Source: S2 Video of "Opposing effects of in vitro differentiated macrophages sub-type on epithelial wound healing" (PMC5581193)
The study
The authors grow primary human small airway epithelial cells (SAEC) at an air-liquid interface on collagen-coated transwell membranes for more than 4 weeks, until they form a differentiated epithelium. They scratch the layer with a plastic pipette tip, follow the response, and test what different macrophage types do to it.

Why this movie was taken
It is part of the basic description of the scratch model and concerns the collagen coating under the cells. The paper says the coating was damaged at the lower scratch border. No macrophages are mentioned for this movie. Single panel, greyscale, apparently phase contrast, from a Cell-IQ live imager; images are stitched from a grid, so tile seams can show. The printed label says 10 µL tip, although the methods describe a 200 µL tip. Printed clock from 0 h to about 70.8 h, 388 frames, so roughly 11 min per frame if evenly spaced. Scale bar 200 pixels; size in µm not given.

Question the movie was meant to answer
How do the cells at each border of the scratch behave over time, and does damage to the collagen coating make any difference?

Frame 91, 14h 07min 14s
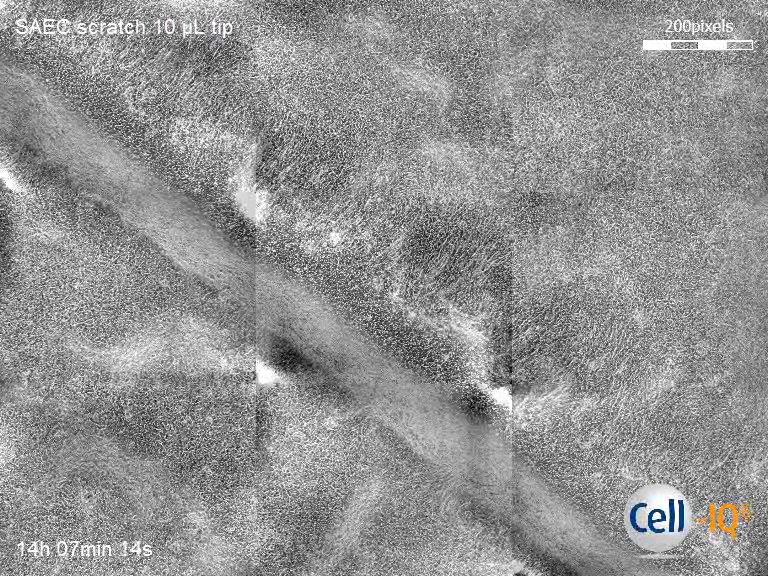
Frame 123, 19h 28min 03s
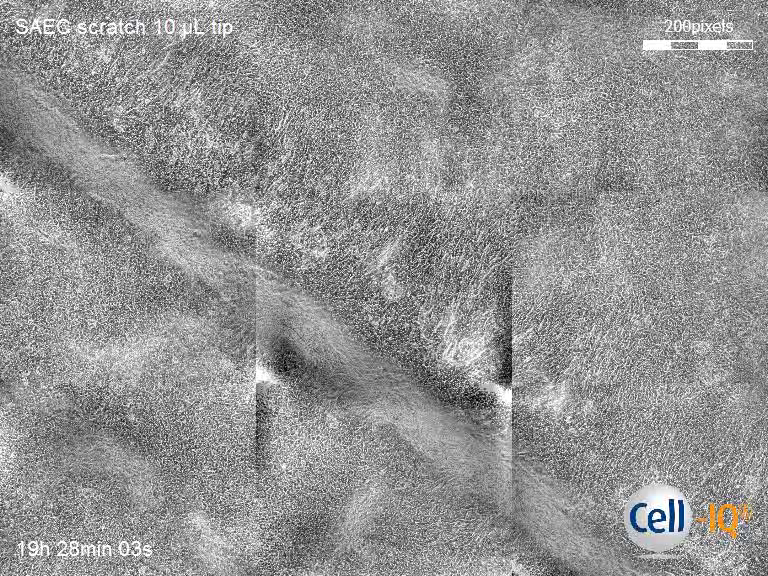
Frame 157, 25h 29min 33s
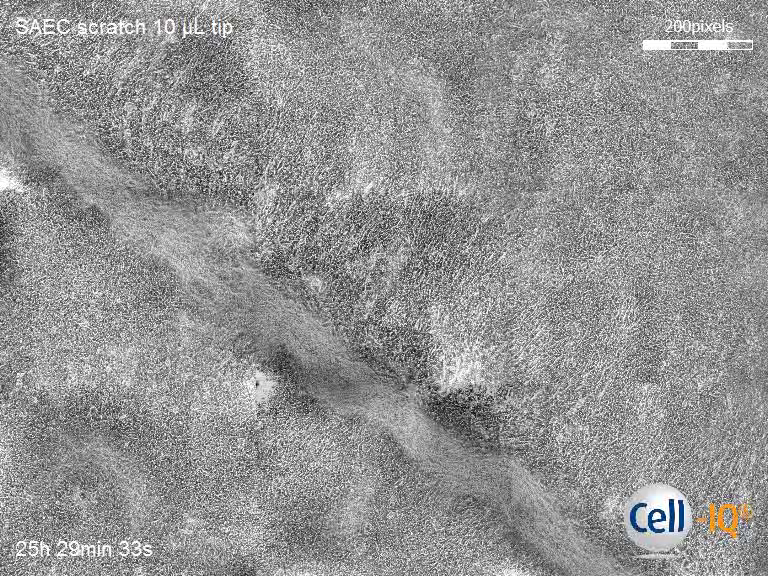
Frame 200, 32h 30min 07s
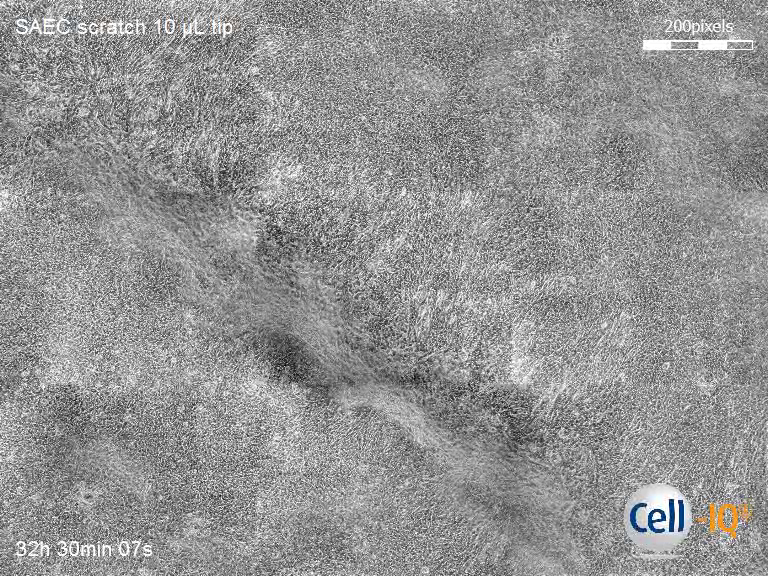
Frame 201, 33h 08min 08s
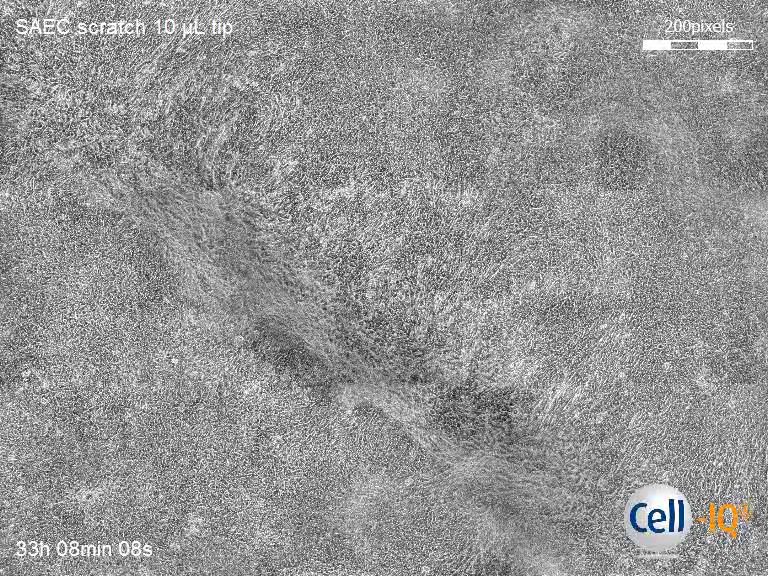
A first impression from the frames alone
The smooth strip behaves like a loose, deformable film, so 'damaged coating' may mean bunched or detached collagen and not missing collagen. Seen: the upper sheet crosses the speckled floor, where the porous membrane plausibly shows through, at a fairly steady pace. The strip starts featureless, gains fine wavy lines at about 17 to 18.5 h as the sheet arrives, pinches, becomes a band of fibres mostly parallel to the wound by 33 h, breaks into remnants by about 35.5 h and disappears. Inference: this sequence resembles a slack film being wrinkled, gathered and covered. The ground that hinders cells could be soft or raised material that absorbs traction, while the ground crossed easily might carry thin or little collagen. Thin elongated cells lying along the strip could look similar.

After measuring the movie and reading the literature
Smooth wound strip not shown to be loose collagen
A smooth strip beside one edge of a scratched airway cell layer becomes lined and vanishes, but it shows no clear stretching or bunching before cells arrive and a similar strip in the companion movie rides ahead of a freely advancing sheet, so an optical or sheet-edge effect is somewhat more likely than a loose collagen film.

First, what could not be tested: neither movie shows collagen, nuclei or height, so the strip's material stays unknown. The evidence is one wound in S2, sampled at three sites, and one wound in S1.

The strip is real. At 3 of 3 sites its texture starts near a third of that of unwounded sheet, lines mostly parallel to the wound develop, and it is gone by about 35.5 h. Other parts of the described sequence are weaker. Lasting narrowing is seen at 1 of 3 sites; at the other two the smooth zone spreads over the lower border. Frames come in bursts with gaps of about 40 minutes, and much of the loss falls across such gaps, so tearing is not resolved. The onset of lines overlaps a blurred episode, although relative contrast still rises at 2 of 3 sites.

A loose film should deform when a sheet arrives. Up to frame 122, 0 of 255 displacement estimates exceeded 1.5 pixels between bursts, with summed drift up to 2.4 pixels at site 1. Correlation in the strip is only moderate, so small or unresolved wrinkling remains possible. One coarser estimate suggested more motion at site 1 and was not reproduced. After frame 122 the strip decorrelates as it gains texture at 3 of 3 sites, as expected if cells enter, but wrinkling would look similar. Lines at site 1 precede the visible motion front by about 30 pixels, which favours a film or thin unseen cells over late entry alone.

S1 is the most useful comparison. Smooth wedges lie at both borders from the first frame, one joining a debris halo to the border. At the upper right border the wedge moves with the sheet in 4 of 4 row bands, becomes lined, turns into a bright ridge and vanishes while the sheet keeps advancing. If it is the same feature, a fixed defect in the floor cannot explain it, and a smooth strip alone does not mark ground that stops cells. That equivalence is an assumption.

A meniscus or steep, defocused sheet margin fits both movies best, at about even odds; a flap of cells or mucus, a collagen film and bare membrane share the rest. The paper reports impaired repair at damaged coating, but the figures viewed contain no collagen stain or damaged-border comparison. Scratch damage to matrix and closure over non-adherent gaps are known.

Verdict: appearance partly confirmed; loose-film reading not supported, though not excluded. The strip should not be used as a map of coating damage.

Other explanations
1. Residual thin cells, mucus or torn sheet flap (about 20%). For: the S1 strip moves with the sheet; lines along the border; the smooth zone spreads over the lower border in S2 at 2 of 3 sites. Against: nearly featureless for about 17 h; no nuclei resolvable.
2. Loose or bunched collagen film (about 15%). For: lines precede the front at site 1; relative contrast rises early at 2 of 3 sites; small summed drift toward the lower sheet at site 1 (-1.4 to -2.4 px); narrowing at site 2. Against: 0 of 255 pair displacements above 1.5 px before f122; no lasting narrowing at sites 0 and 1; the S1 look-alike does not stop cells. Wrinkling in place, or a film carried by the sheet edge, is not excluded.
3. Bare or grooved membrane where collagen is missing (about 15%), the paper's reading if the strip is the damage. For: the lower border hardly moves and the paper reports coating damage there. Against: the S1 look-alike moves, which a floor defect cannot do. It is an assumption that S1 and S2 strips are the same thing and that S1's coating is intact; the paper does not say so for S1.

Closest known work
Nearest opened: PMC5581193 (source). Same movie and same impaired border; it speaks of damaged coating and does not separate missing from loosened collagen. Left as new: only the description of the strip and the S1 comparison, both untested as to material.
PMC12731330 (opened, passages): scratching may damage or remove ECM; no loosened film in the passages read.
PMC4309897 (opened, passages): keratinocytes close non-adherent gaps by actin cables into a suspended sheet with tangential actin; engineered circular gaps, not a scratch.
PMC4499882 and PMC9138674 (abstract only): pulling on 3D collagen; migration on different coatings.
No paper on the strip was found in title/abstract searches of PMC, which is a limited search.

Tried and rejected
Global drift: a few px, removed using the lower sheet. Even time base: rejected. A fixed-lag estimate of -7.7 px at site 1, s=25 over f100-140 (-3.4 and -3.9 at sites 0 and 2; background about -2) speaks for strip motion; burst-to-burst estimates gave -0.5 for f97-122 and -1.6 to -0.8 for f122-148 at s=20-30, so it was not reproduced, but NCC after f122 is below 0.5 and later motion is unresolved. My first statement that the strip stayed within 1.5 px holds per window only; summed drift reaches -2.4 px. Site-1 narrowing claim from raw contours replaced by normalised widths. Refocusing as the whole cause of the strip's loss: rejected. Strip-versus-no-strip speed in S1: not claimed, front detection failed in most lower rows. Rigid carriage of S1 strip texture: not supported (NCC mostly 0.2-0.6). Clock montage in a check was cropped. A check opened an unrelated paper by mistake.

